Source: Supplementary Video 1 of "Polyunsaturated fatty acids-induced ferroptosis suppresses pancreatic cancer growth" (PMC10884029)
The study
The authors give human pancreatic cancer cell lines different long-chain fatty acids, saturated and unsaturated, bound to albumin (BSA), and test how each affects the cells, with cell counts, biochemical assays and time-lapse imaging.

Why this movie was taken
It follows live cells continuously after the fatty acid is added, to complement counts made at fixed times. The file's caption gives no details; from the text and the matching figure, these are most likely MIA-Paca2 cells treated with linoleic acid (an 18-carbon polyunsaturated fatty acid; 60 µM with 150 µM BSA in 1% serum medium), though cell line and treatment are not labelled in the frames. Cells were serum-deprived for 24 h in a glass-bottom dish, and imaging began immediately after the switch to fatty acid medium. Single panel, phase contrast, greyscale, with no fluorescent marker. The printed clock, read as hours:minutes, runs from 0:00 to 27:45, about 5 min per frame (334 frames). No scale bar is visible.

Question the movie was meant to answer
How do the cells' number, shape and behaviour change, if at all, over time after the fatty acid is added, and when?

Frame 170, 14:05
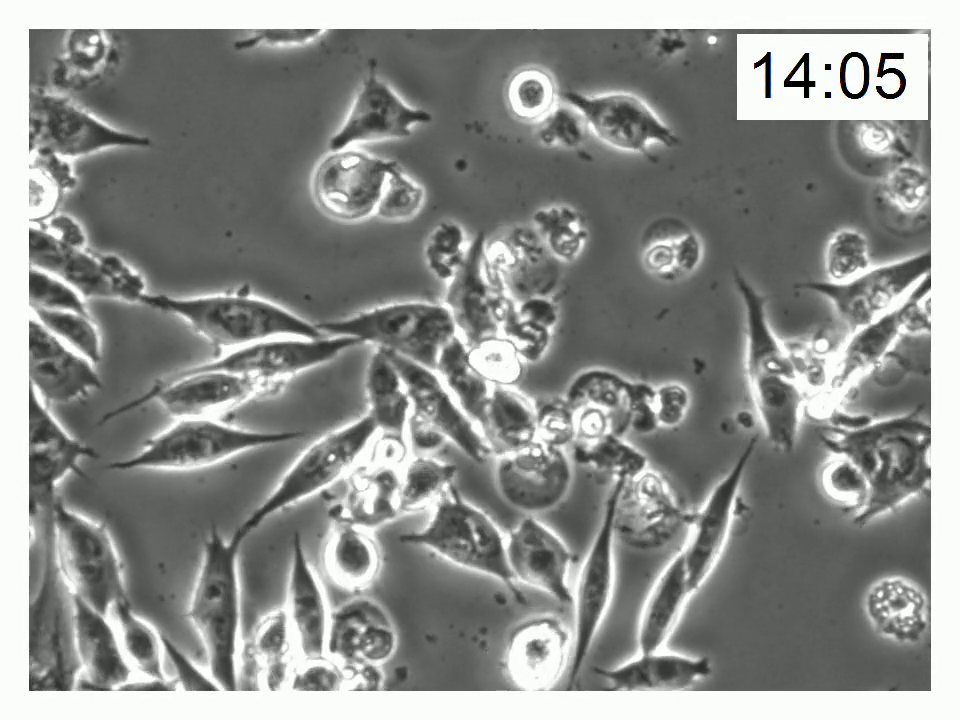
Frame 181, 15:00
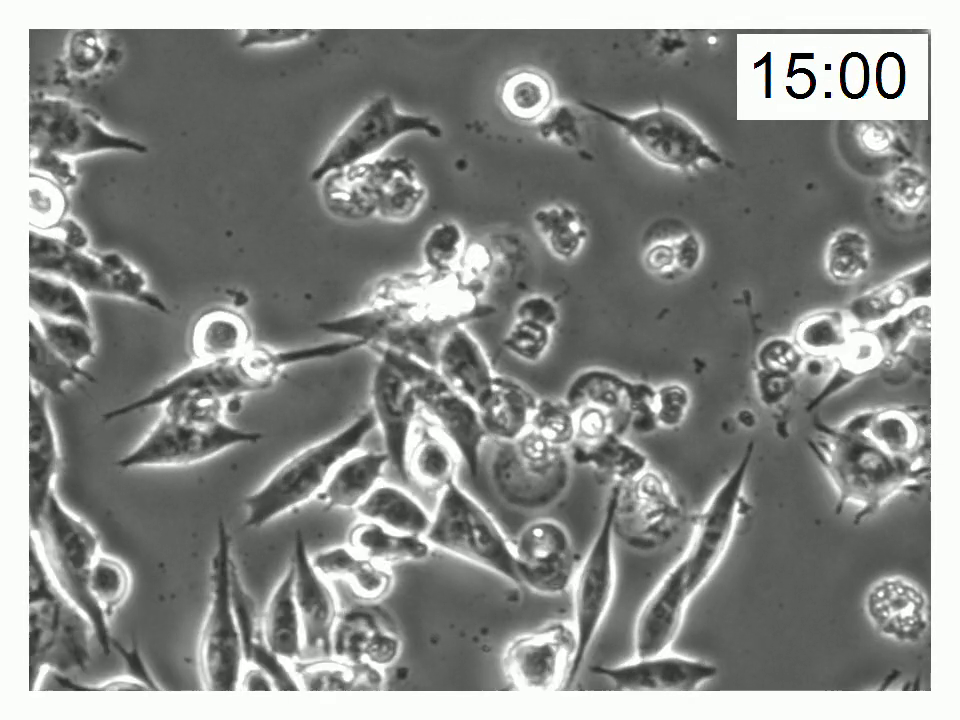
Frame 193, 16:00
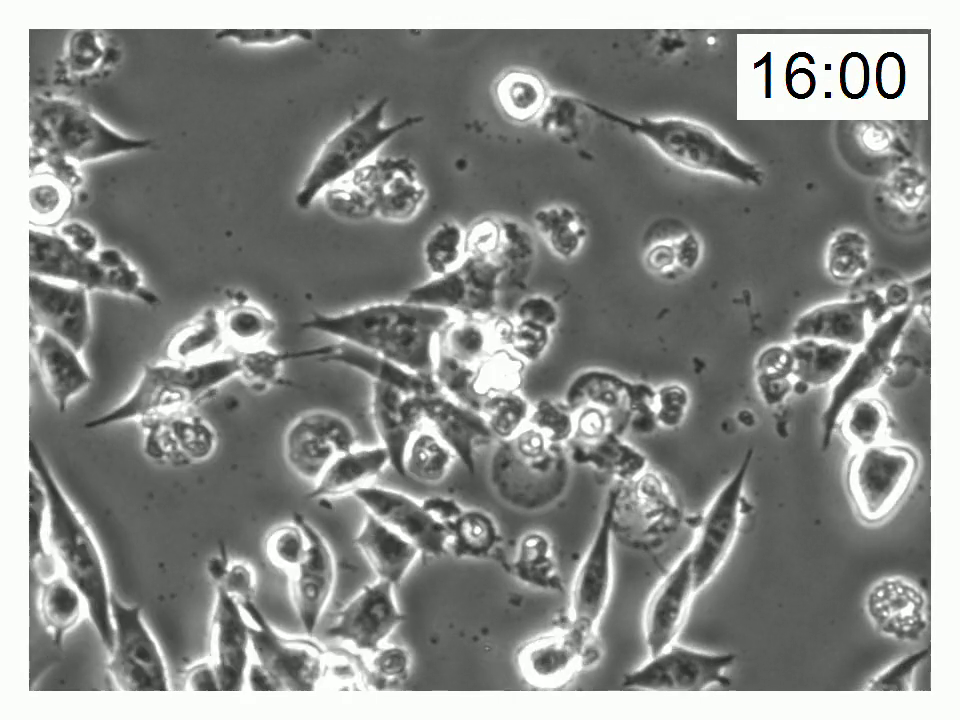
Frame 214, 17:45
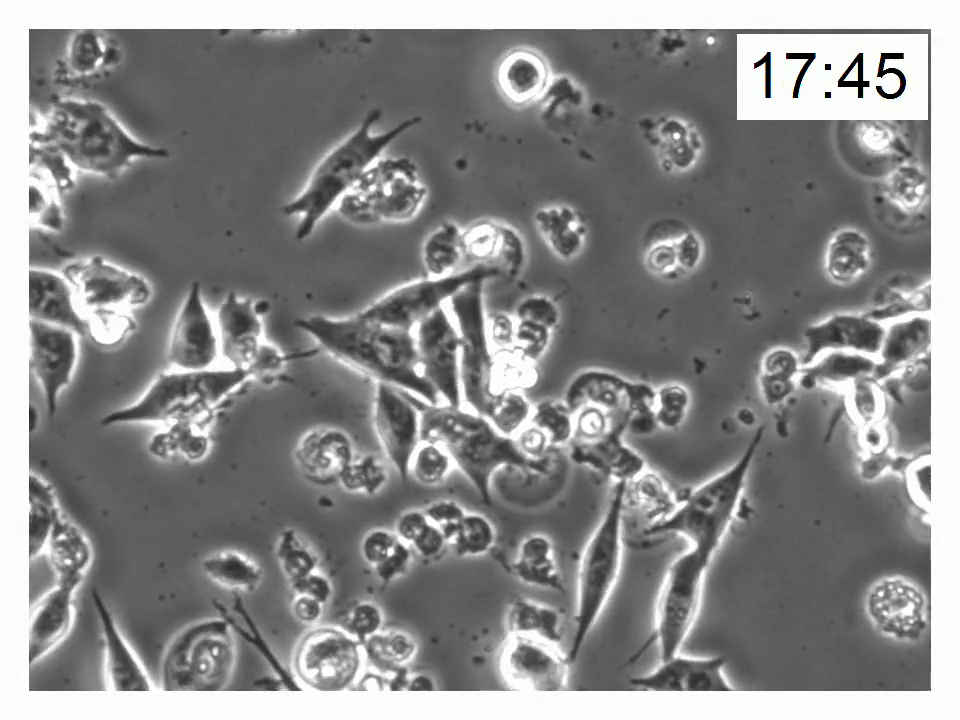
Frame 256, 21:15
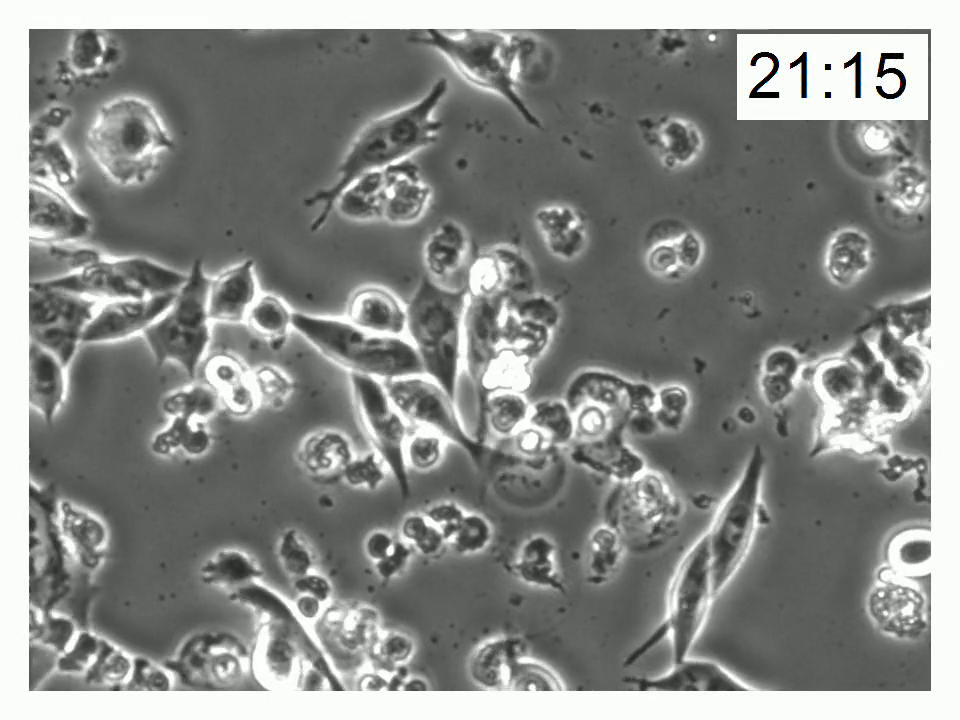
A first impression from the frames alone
A group lies against corpses for hours without loss, then fails within about an hour. Seen in frames: from about 17:25 to 21:20 the central spindles stay flat and tightly packed against remnants while the lower cluster beside them is already dead. Between 21:25 and 22:25 they then swell one by one, and by 22:55 only granular beads remain. Inference: old corpses are not enough to kill. A threshold, such as slowly exhausted peroxide defence or accumulated oxidisable membrane lipid, could be crossed first, with a fresh lysis then tipping the neighbours. This delayed, collective switch is not explained by simple contact spread or by a fixed resistant state.

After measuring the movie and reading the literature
A cell island survives beside corpses, then collapses
In one film of pancreatic cancer cells fed linoleic acid, six touching cells sat beside dead and freshly bursting neighbours for over five hours without a loss, then all six burst within about an hour, but a cell touching one of them lived on and other groups nearby had already died earlier.

What cannot be tested comes first. The paper has one movie, with no inhibitor, sensor or BSA film, so the proposed cause, exhausted peroxide defence or oxidised-lipid loading, is untested. The one available test of a timed switch across the field came out against it: 7 of 12 early deaths and 9 of 13 late deaths were followed within an hour by a near neighbour.

What is seen is real, for one island. Six flat cells lie against remains of dead neighbours. From about frame 189 to 256, some 5.6 hours, I saw 0 of 6 die. A and B then swell at about 21:20, nothing new starts for 40 minutes, and C to F balloon by 22:20; 6 of 6 are beads by 22:50. Light, focus and position are steady.

The first reader's quiet period needs trimming, since a rounded cell in the island's gap died at about 15:35 and a probable division came just before. That and two further deaths within 100 pixels by frame 196, and one at 205, did not tip the island. At the other end, the cell touching spindle E when it burst was followed alive for 5.4 hours to the last frame. So contact with a fresh lysis was not enough in these cases, early or late.

Deaths cluster in space and time: 24 close pairs against 8.9 expected, and 12 against 4.4 with the island counted once. A scan allowing for choosing the island afterwards gives p=0.0055, but under scoring error the worst p is 0.076. Twelve of 28 deaths fall in one field-wide burst, so part of the synchrony may be a shared clock; the hand list is incomplete at the edges.

I cannot tell local transfer from neighbours of similar state. Because every cell is treated, pattern alone is not proof, as PMC8007748 also warns. Ferroptosis as the mode rests on the paper's ferrostatin-1 and chelator rescues, not on the movie.

The source reports swelling and rupture after about 13 h and crops a pair from this field dying together, with no remark on synchrony. Figures 2, 3, 6 and 8 do not address spread. Priming followed by collective ferroptosis is known with erastin, and contact spread after GPX4 loss. This is a new case of a known kind. The useful test is to burst one chosen cell at 15 h and at 21 h in many LA and BSA islands, with late ferrostatin-1.

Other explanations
1. Shared cell-autonomous clock among similar or sister neighbours, no signal: about 0.35. For: 12 of 28 deaths field-wide at 256-286, simultaneous A and B, probable recent division. Against: island tighter than that burst (p=0.014, post hoc). 
2. Field-wide trigger or phototoxicity: about 0.1. For: same burst; no BSA movie; dish counts at 24 h fall less than this field does. Against: no light, focus or position jump; left island and lone spindle live. 
3. Post-hoc choice of a tight group: about 0.07. Against: scan p=0.0055, limited by hand scoring. 
4. Mechanical pulling: about 0.03. Against: cells balloon and vacuolate in place.

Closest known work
Nearest: PMC11639682 (opened passages): erastin primes cells from monostable to bistable ROS, random starts, then trigger waves. Same: priming, then collective loss. Differs: erastin, confluent RPE cells, controlled light start; here linoleic acid, one six-cell island, no wave or speed shown. 
PMC11947162 (opened passages): spread through membrane contact, dead cells cluster; bystanders untreated, here all cells treated. 
PMC8007748 (opened passages): lipid peroxidation passes to untreated neighbours; says spread pattern alone is not proof when all are treated, which limits this movie. 
PMC13440254 (opened passages): review; sensitised recipients as the gate. 
PMC13503882 (opened passages): review; threshold behaviour, and clustering may be coincident injury. 
PMC8046803 (not opened; abstract): conjugated linolenic acid ferroptosis. 
Left as new: only the description of this time course in one linoleic-acid island.

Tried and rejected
Early-against-late contagion test: no difference, 7 of 12 against 9 of 13. Automatic settling times as statistics: lag and overwriting. Wave speed or direction: six cells, two starts, no scale bar. Shock seen as brightness, focus or shift jump: none. Weakest clustering results: jitter worst p=0.076, 60 px p=0.022. Edge and floating cells not scored.

